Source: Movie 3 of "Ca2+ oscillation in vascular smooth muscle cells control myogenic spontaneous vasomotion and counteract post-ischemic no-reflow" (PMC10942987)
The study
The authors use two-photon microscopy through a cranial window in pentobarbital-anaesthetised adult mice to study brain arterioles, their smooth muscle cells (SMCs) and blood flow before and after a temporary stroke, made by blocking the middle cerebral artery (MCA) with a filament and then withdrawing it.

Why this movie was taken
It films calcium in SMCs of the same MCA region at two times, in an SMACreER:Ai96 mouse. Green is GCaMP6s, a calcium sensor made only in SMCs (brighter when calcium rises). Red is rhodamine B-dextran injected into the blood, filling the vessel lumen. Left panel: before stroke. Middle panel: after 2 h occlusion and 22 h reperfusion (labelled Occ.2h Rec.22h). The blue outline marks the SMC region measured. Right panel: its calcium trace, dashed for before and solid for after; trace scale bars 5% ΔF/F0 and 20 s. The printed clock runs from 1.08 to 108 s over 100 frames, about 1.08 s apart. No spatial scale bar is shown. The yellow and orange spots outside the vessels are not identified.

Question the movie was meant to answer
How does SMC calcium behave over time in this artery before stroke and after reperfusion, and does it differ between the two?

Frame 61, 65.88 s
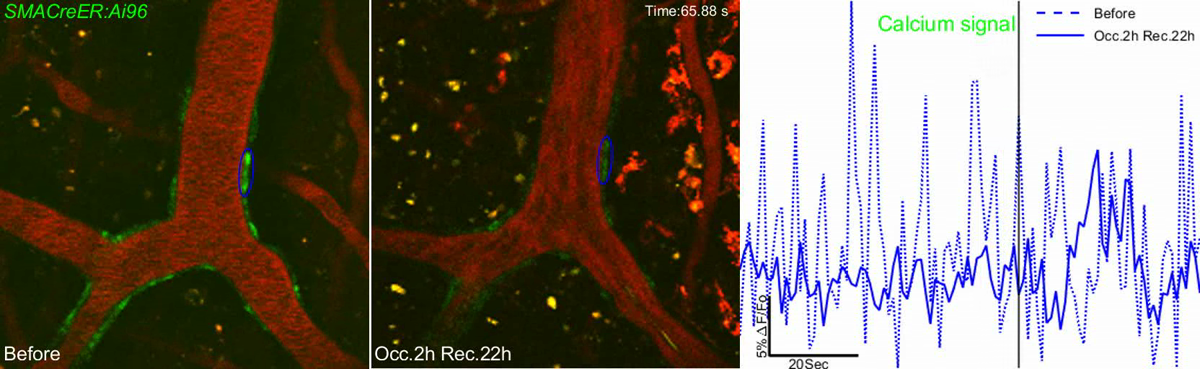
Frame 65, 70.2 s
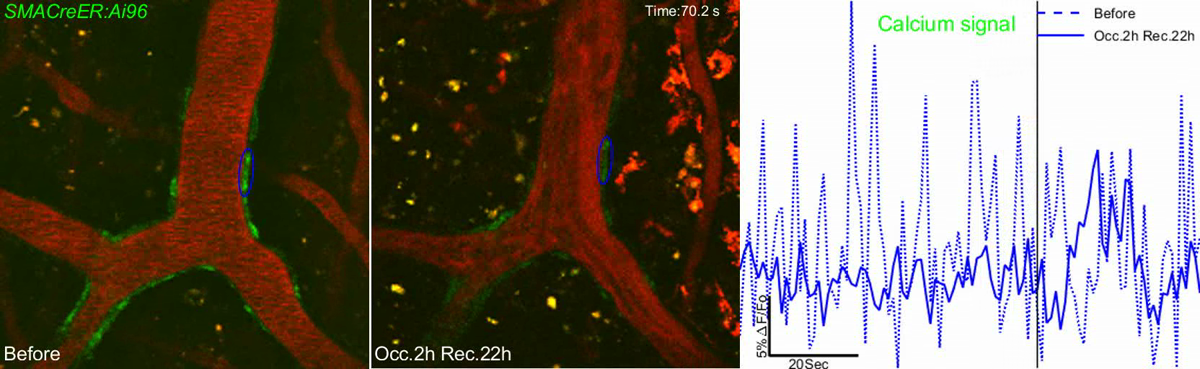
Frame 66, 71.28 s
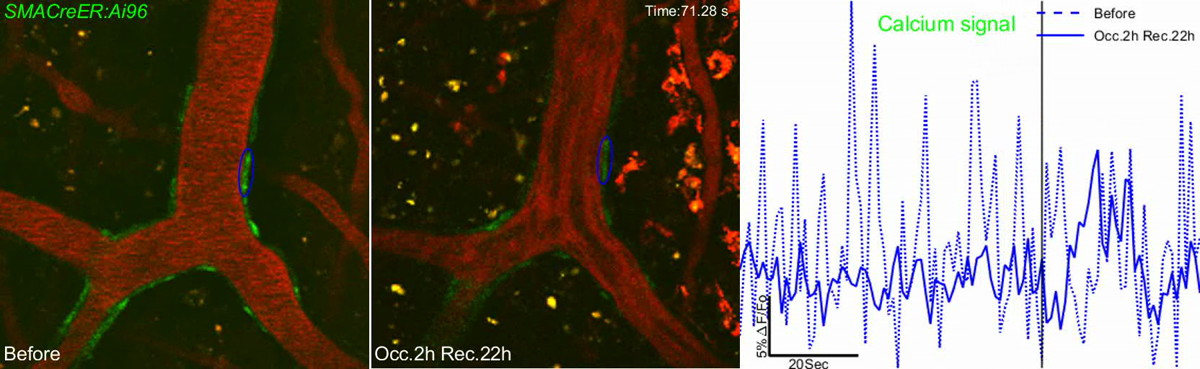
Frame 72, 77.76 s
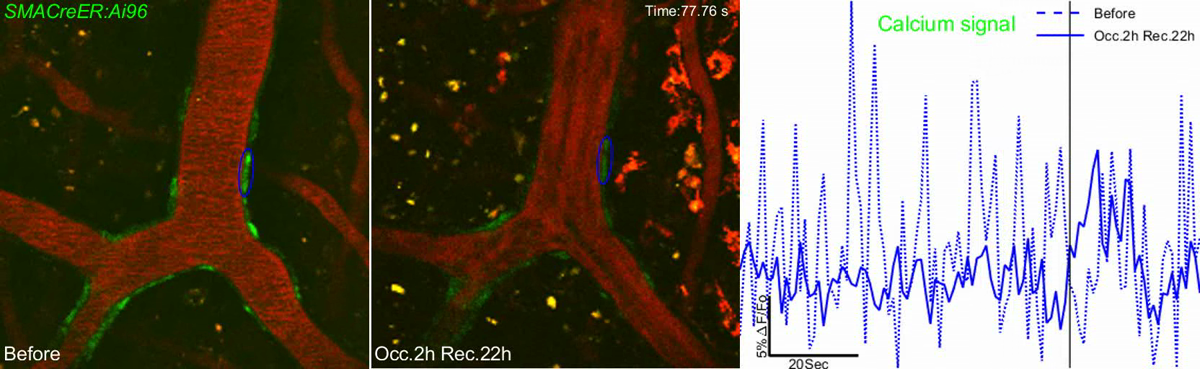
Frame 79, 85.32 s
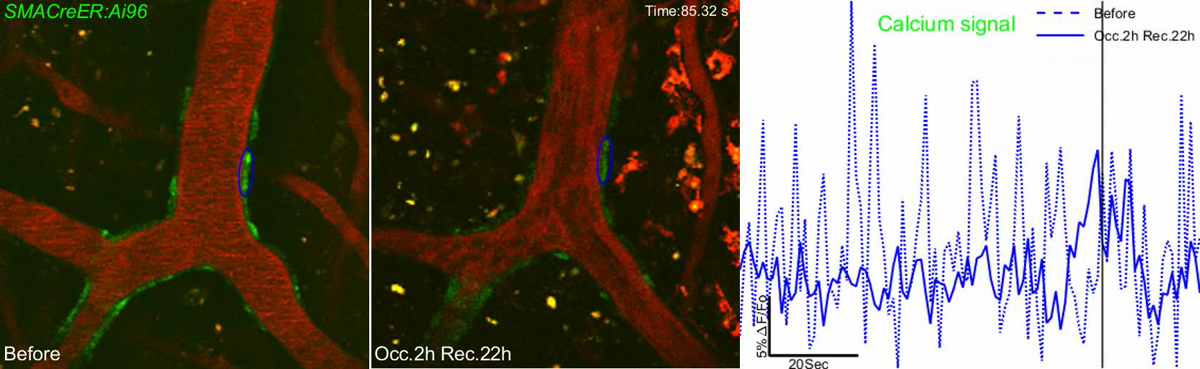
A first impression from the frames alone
A slow, lasting calcium rise spreads over much of the post-stroke wall, and the plotted trace hides that it persists. Seen: GCaMP6s in many wall segments is faint in the first minute, brightens from about 60-75 s, and is still above its early level at 108 s. The outlined wall also looks brighter at 90-108 s than at 1-50 s. The plotted solid trace nevertheless falls back to, or below, its early level after about 95 s. Inference: the trace was probably detrended or drawn against a moving baseline, so a sustained rise appears as one short cluster. The post-stroke change would then be a switch from brief local transients to slow tonic loading, as well as a loss of oscillation. Shared depolarisation, slow calcium entry or weak removal could produce it. A small focus drift remains possible, although bodies outside the vessel barely change.

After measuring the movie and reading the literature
Plotted trace hides slow post-stroke artery calcium rise
In one brain artery filmed a day after a temporary stroke, the calcium signal in the muscle wall rose slowly in ten of ten places measured and stayed partly raised, but the published trace shows only a brief bump, most likely because it was measured against a moving baseline.

The first reader saw the artery wall brighten slowly after stroke and thought the plotted trace concealed it. Both points hold in this one artery. The proposed switch to tonic calcium loading does not follow, and its mechanism could not be tested.

SMC GCaMP6s fluorescence was low for about a minute, then rose in 10 of 10 measured wall segments. In frames 80-99 the outlined cell was 45% brighter than in frames 1-50, and the downstream wall, side branch and divider about twice as bright. All ten were still above their early level in the last ten frames, though only six kept half of their peak rise. The segments were chosen after seeing where the wall had brightened.

Focus drift is the main worry and cannot be excluded without a calcium-insensitive label. Side-branch red rose about 14% and the trunk widened 0.7 px; single bodies outside the vessel drifted either way by up to 19%, and their smoothed average correlates with the wall. But that average changed by only 2% and then 0%, body sharpness was flat, and most image movement preceded the rise. Segments also differed in time: eight reached half-rise at 75-84 s, the left corner made separate waves and returned to base, and the upper left wall flashed at 106 s. None of seven pre-stroke segments and none of 30 post-stroke GFP wall pieces in Movie 2 rose this way. The outline stayed below its pre-stroke level.

Why does the trace fall back? Methods define baseline as the sixth smallest value in a sliding 20-frame window. With a centred window this matches the hand-digitised solid trace at r=0.92, against 0.60 for raw signal, and removes the final elevation; it was the best of 12 variants, and other placements fit less well. In 9 of 10 segments the late elevation almost vanishes. That the authors used exactly this for display is inferred.

The paper's Fig. 3b kymograph seems to extend some 30 s beyond the movie, with the right wall still bright (by eye), but its bright first seconds are not in the movie. Fig. 3l's three-mouse average is flat, and neither ME-Linker movie shows a rise, so nothing supports a general effect.

Calcium rose without narrowing at the one reliable trunk position. The secure result is narrow: this trace, so normalised, cannot show slow changes, and a slow brightening was present here.

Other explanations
(a) Slow z-drift as main cause, about 12%. For: side-branch red up about 14%, left trunk edge moves about 1 px, trunk widens 0.7 px; smoothed bodies correlate with the walls; single bodies drift up to 19%. Against: mean body change 2%, body sharpness flat, most edge movement precedes the rise, segments peak at different times and one returns to base. A contribution in the obliquely cut side branch is likely.

(b) Display gain or laser drift, under 3%. Background and lumen do not rise; weak shared frame-to-frame brightness exists (residual correlations with bodies 0.12-0.52) but is far smaller than the rise.

(c) Blood dye bleeding into green, under 3%. Lumen red falls 4-8% late.

(d) Given real calcium: a long spontaneous wave of ordinary kind, not injury-specific, about 50%. For: partial decay, several waves at the left corner, bright start in the Fig. 3b kymograph. Against: 0 of 7 pre-stroke segments show it in 108 s; largest 20-frame swing 1.5-fold before, 2.4-fold after.

(e) Given real calcium: spreading depolarisation, about 10%. For: 8 of 10 half-rises within about 10 s. Against: no constriction at the one reliable trunk position, 65.2 to 65.9 px; the paper's KCl event is larger and strongly constricts. Flow and voltage not tested.

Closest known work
Nearest opened: PMC10942987 (source). Same vessel; reports lost oscillation and lower basal calcium, shows the late brightening in Fig. 3b without comment. Left as new: measuring that rise, its spread over 10 segments, and that the stated baseline removes it from the plotted trace.
PMC9057602 (opened, passages): in vivo GCaMP5G pericyte calcium raised after 7.5 min carotid occlusion and 70-90 min reperfusion. Same: post-ischaemic mural calcium elevation. Differs: capillary pericytes, much earlier, with constriction.
PMC8294852 (opened, passages): spontaneous calcium signals of SMCs and pericytes. Same: GCaMP6s mural cells in mouse cortex. Differs: no stroke; the large lasting response in the passages read is drug-evoked.
PMC6701129 and PMC12096159: not opened, abstract openings only; leads, not tests.
Searches returned no report of a minute-scale spontaneous SMC calcium rise in the MCA a day after transient occlusion; searches cover titles and abstracts only.

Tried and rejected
Diameter at trunk rows 70-80 and 190-198: the half-height fit jumped or crossed the junction, so only rows 120-130 count; 'no constriction' thus rests on one position. The lumen streak detector mostly caught moving bright cells and body edges; used only for two kymograph landmarks, chosen after seeing the kymograph. Forward and trailing baselines fit less well (0.50-0.70 and 0.72-0.79). Movie 5 and 6 pieces are dim and include extravascular bodies, weak controls. Fig. 3d basal values could not be recomputed; the frames used are unknown.

